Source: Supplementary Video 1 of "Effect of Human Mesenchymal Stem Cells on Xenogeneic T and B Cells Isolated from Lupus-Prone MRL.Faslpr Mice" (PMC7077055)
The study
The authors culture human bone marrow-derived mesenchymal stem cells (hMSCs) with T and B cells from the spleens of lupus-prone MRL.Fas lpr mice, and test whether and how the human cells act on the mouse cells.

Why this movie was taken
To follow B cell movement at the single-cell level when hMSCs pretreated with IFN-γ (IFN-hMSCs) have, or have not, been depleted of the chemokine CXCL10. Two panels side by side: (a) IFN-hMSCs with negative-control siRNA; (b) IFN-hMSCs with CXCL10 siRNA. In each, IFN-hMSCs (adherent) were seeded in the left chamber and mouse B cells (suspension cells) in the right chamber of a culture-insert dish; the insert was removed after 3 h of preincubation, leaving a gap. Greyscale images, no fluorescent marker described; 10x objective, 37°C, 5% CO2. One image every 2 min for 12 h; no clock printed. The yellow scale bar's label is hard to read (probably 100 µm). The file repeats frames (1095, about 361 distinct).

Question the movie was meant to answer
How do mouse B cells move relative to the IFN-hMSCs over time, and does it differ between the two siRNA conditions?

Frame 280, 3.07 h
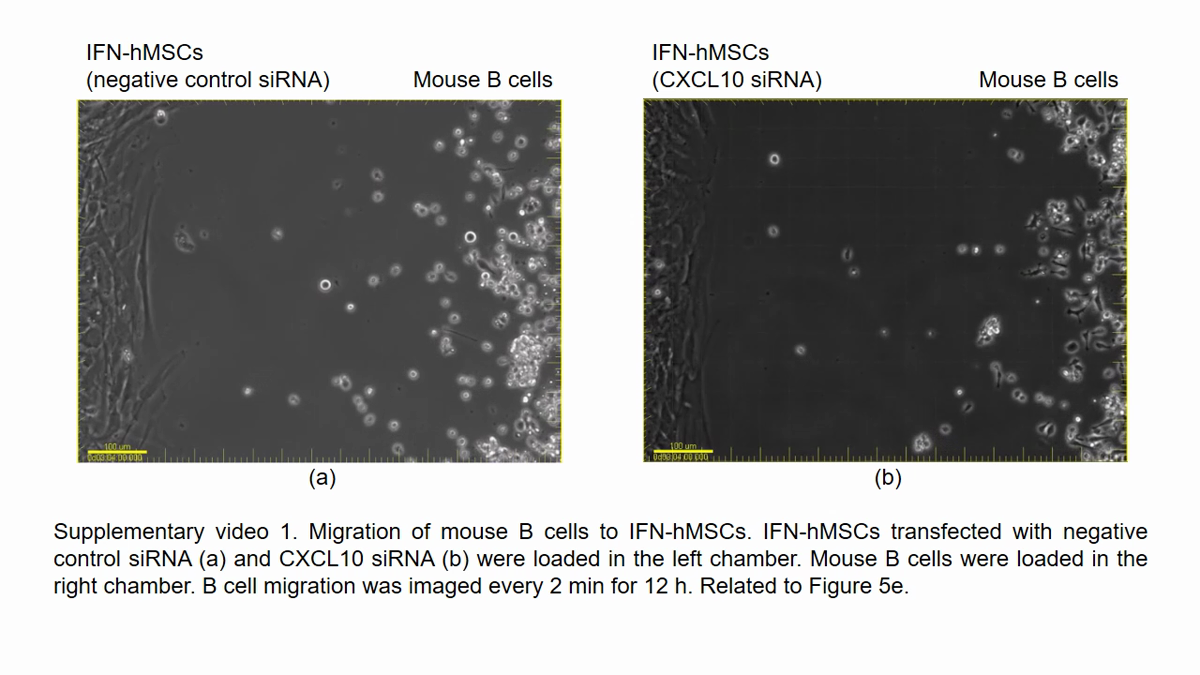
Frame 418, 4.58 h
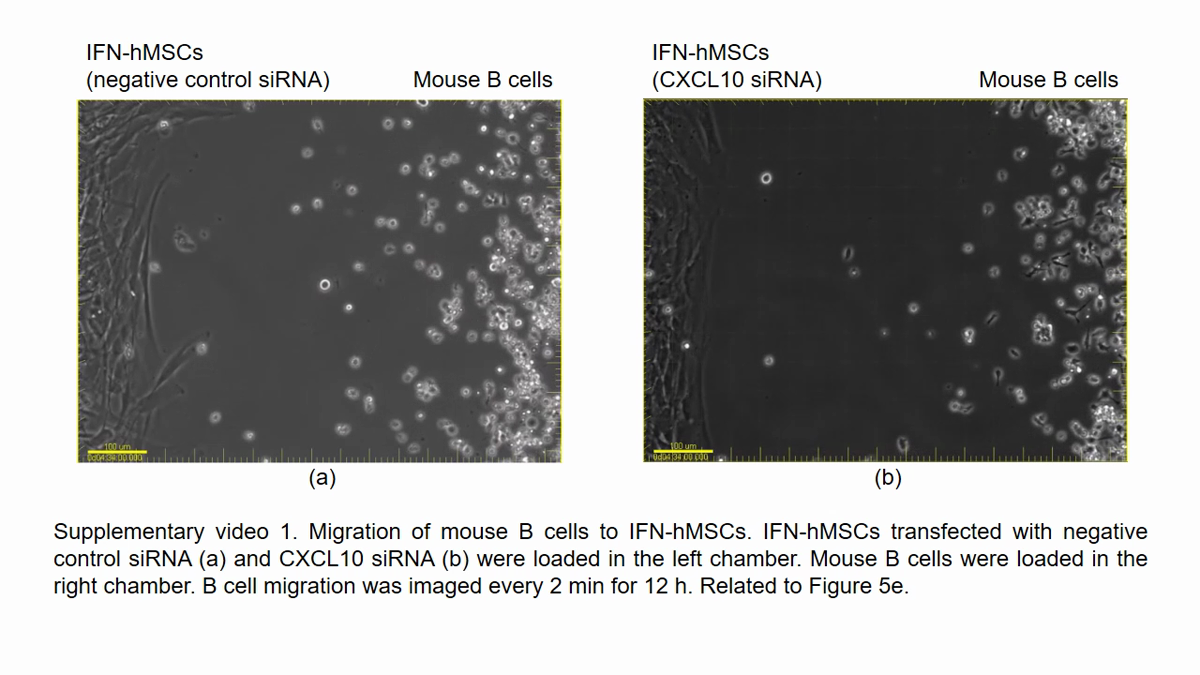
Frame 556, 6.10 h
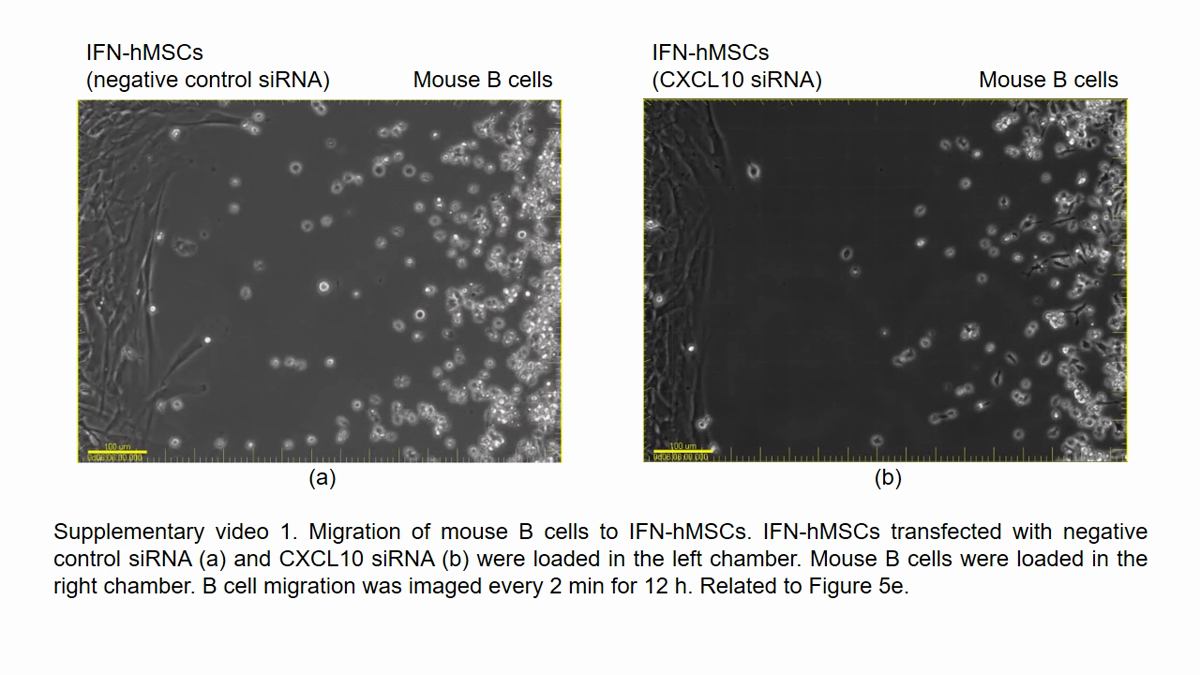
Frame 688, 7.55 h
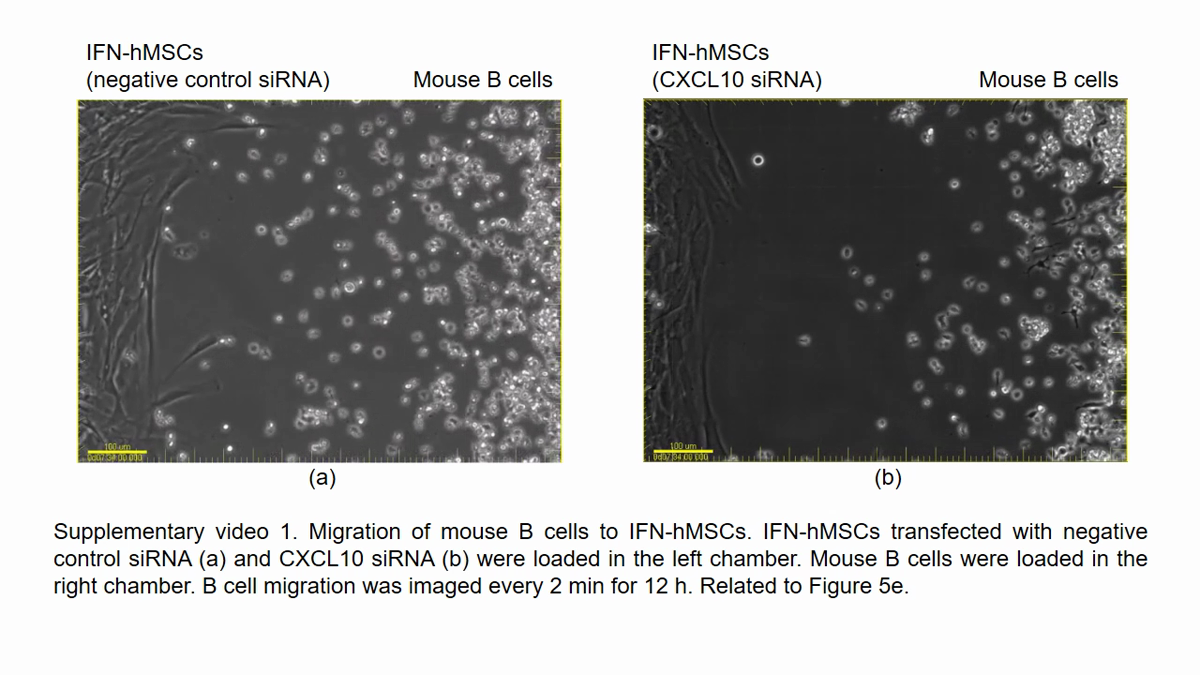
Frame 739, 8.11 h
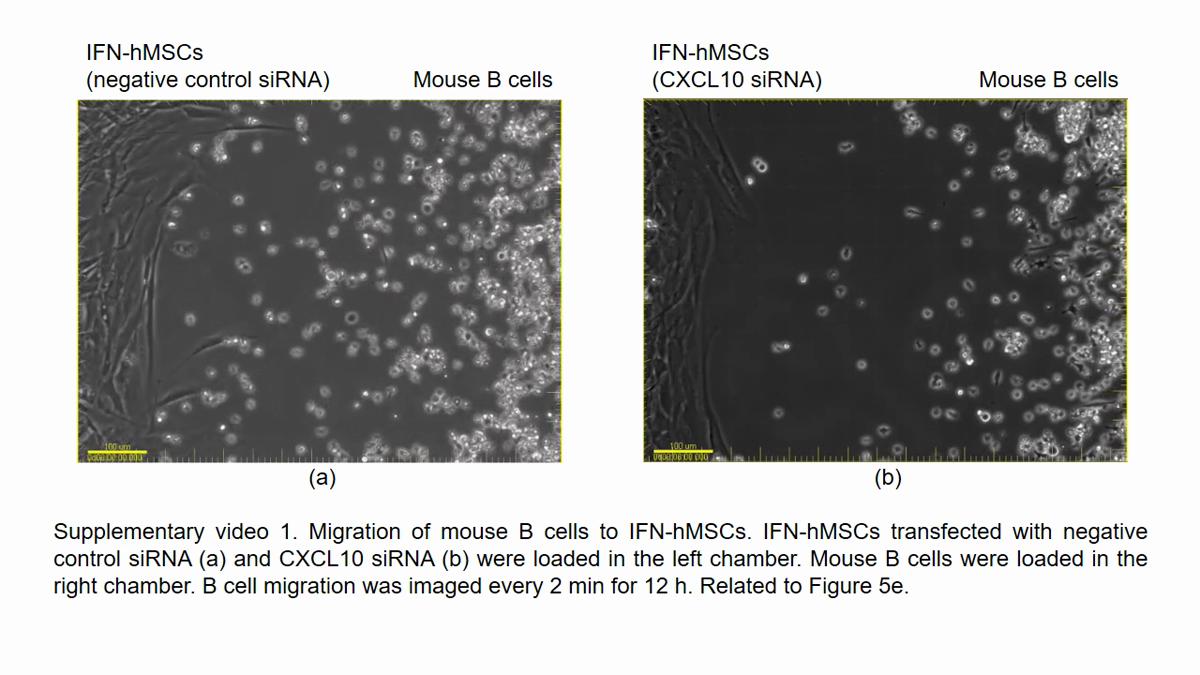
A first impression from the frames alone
The B cell reservoir fills faster facing CXCL10-competent MSCs; this may be an outcome of the signal or a confounder that creates the result. Seen: the control packed side thickens while it loses cells to the gap, so cells probably enter from beyond the field. The earlier measurement put control coverage near 0.55 by 5 h, a level the siRNA side reached only near 10 h, and at matched coverage the siRNA gap was no emptier. Inference: either unequal seeding or supply explains much of the apparent chemotaxis, or CXCL10 already draws in cells from outside the field and supply is itself the response. The movie cannot separate these, and they give opposite readings of the experiment.

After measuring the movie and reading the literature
Control B cells mobilised sooner; cause remains unclear
In the one movie showing mouse B cells crossing towards human stem cells, the control B cells began moving in larger numbers within the first hour although their side started less full than the chemokine-knockdown side, so visible cell numbers alone do not explain the result, but neither a true chemokine effect nor a difference between the two wells can be ruled out.

The tests that would settle cause (swapped B cell aliquots, an MSC-free well, imaging across insert removal, replicates) cannot be made from this file: there is one field per condition and no other movie. What follows describes those two fields.

The first reader proposed that the control B cell reservoir fills sooner, so that supply might create the apparent attraction or be a response to it. The filling is real: covered area grows about five-fold in control and 3.5-fold with CXCL10 knockdown, and none of 9765 detections in the gap interior appeared from nowhere. The lead is mostly 1-2.5 h, not 5 h, and the knockdown side starts fuller (0.352 vs 0.289). At matched reservoir coverage its gap holds roughly 63-86% of the control coverage, against the finding, though coverage saturates in piles.

What differs is how many cells move. At matched coverage the control reservoir changes more over 4 min at 8 of 8 levels. Among isolated cells near the front, 51 of 85 segments moved in control and 26 of 96 in knockdown at 0.5-1 h. The MSC strip in the knockdown panel is not slowed, and the difference precedes the point where that panel begins skipping alternate frames.

When the difference begins matters. At 6-12 min the reservoirs are equally mobile (3 of 6 strips); they separate from 12-20 min (6 of 6 strips). That order fits a signal arriving, and corrects my earlier statement that motility differed from the first interval. Yet frame 1 already shows roughly 15 dark, spread cells on the knockdown side against about 3 in control, by unblinded eye, after 3 h behind an insert. The wells were therefore probably not identical. Masking the dark cells detected does not remove the motility difference, so they are not shown to cause it.

The knockdown gap later climbs from 0.05 to 0.25 coverage in 5.1 h against 4.8 h, about 2.5 h late, and its cells then drift left no less than control cells. This looks like delayed mobilisation. Drift is not proof of steering, and my turning test shows no difference between conditions overall.

I put a pre-existing well difference at 0.45 and CXCL10-driven mobilisation at 0.4. The paper's transwell result and n = 3 box counts favour the latter; Fig 5e plots only gap counts at 10-12 h. That migration counts confuse motility with attraction is known (PMC8033042); this is one new case.

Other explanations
1. CXCL10 mobilises B cells at a distance and attracts them, so supply is itself a response (about 0.4). For: motility equal at 6-12 min then diverging; control isolated cells near the front drift left early (mean dx -3.41 px/12 min at 0.5-1 h vs +0.47 siRNA); gap cells at 3-6 h -1.81 px/4 min [-2.61,-1.09] vs -0.01 [-0.48,0.48]; siRNA gap emptier at matched coverage; transwell and n = 3 counts. Against: spread-cell difference already in frame 1; both panels show similar reversal asymmetry overall (0.04 [0.01,0.07] vs 0.04 [0.00,0.08]); leftward drift can come from persistent walkers leaving a dense edge.
2. Unequal seeding or supply beyond the field alone (about 0.1). For: the off-field pool is unseen. Against: visible siRNA pool starts fuller; the motility difference holds at matched coverage 8 of 8.
3. Measurement or display artefact (about 0.05). Against: orderings hold at thresholds 8-18 for the gap and 12-18 for crossing times; the motility difference survives contrast equalisation and shift correction, precedes the frame skipping, and is absent from the MSC strip. For: the dark-cell count is affected by display, and late coverage saturates.

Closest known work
Nearest: PMC8033042 (opened at passages): under agarose, human T cells in a CCL19 gradient show a biased random walk driven largely by chemokinesis; end-point assays confuse raised motility with chemotaxis. Same: a migration count that cannot separate motility from attraction. Left as new: these B cells, this CXCL10 knockdown movie, the early motility divergence and the unequal spread cells, in one field per condition.
PMC4506581 (opened at passages): Fisher-Kolmogorov analysis of scratch assays; wound-closure measures give no insight into mechanism. Same: motility and density must be separated. Differs: proliferating PC-3 cells, no chemokine.
Not opened, search listing only: PMC5356249 (random versus directed motility), PMC10562802 (naive T cells, CCL21), PMC4208362 (leading-edge data). No matching reanalysis of MSC-CXCL10-B cell time-lapse was found.

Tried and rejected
- My first report said motility differed from the first interval. A check went against this: equal at 6-12 min (3 of 6 strips). Claim narrowed and probability of a pre-existing difference lowered from 0.6 to 0.45.
- Panels out of sync: rejected.
- Settling into the gap interior: 0 of 9765 detections, without a positive control.
- Turning bias: equal overall; density-matched 0.00 [-0.05,0.07] control vs 0.06 [-0.02,0.14] siRNA. siRNA also shows a vertical bias (-0.23 [-0.40,-0.06]) and control an opposite x bias at 9-12 h (0.25 [0.03,0.47]), so chemotaxis is not claimed.
- Diffusion-drift fits: D 157-286 (control) vs 61-105 um2/min (siRNA), but boundary-dependent and drift barely improves the fit; not used.
- Image cross-correlation asymmetry: few objects dominate the sparse gap; not used.
- Dark-cell mask: first version found nothing; later versions still miss cells visible by eye.

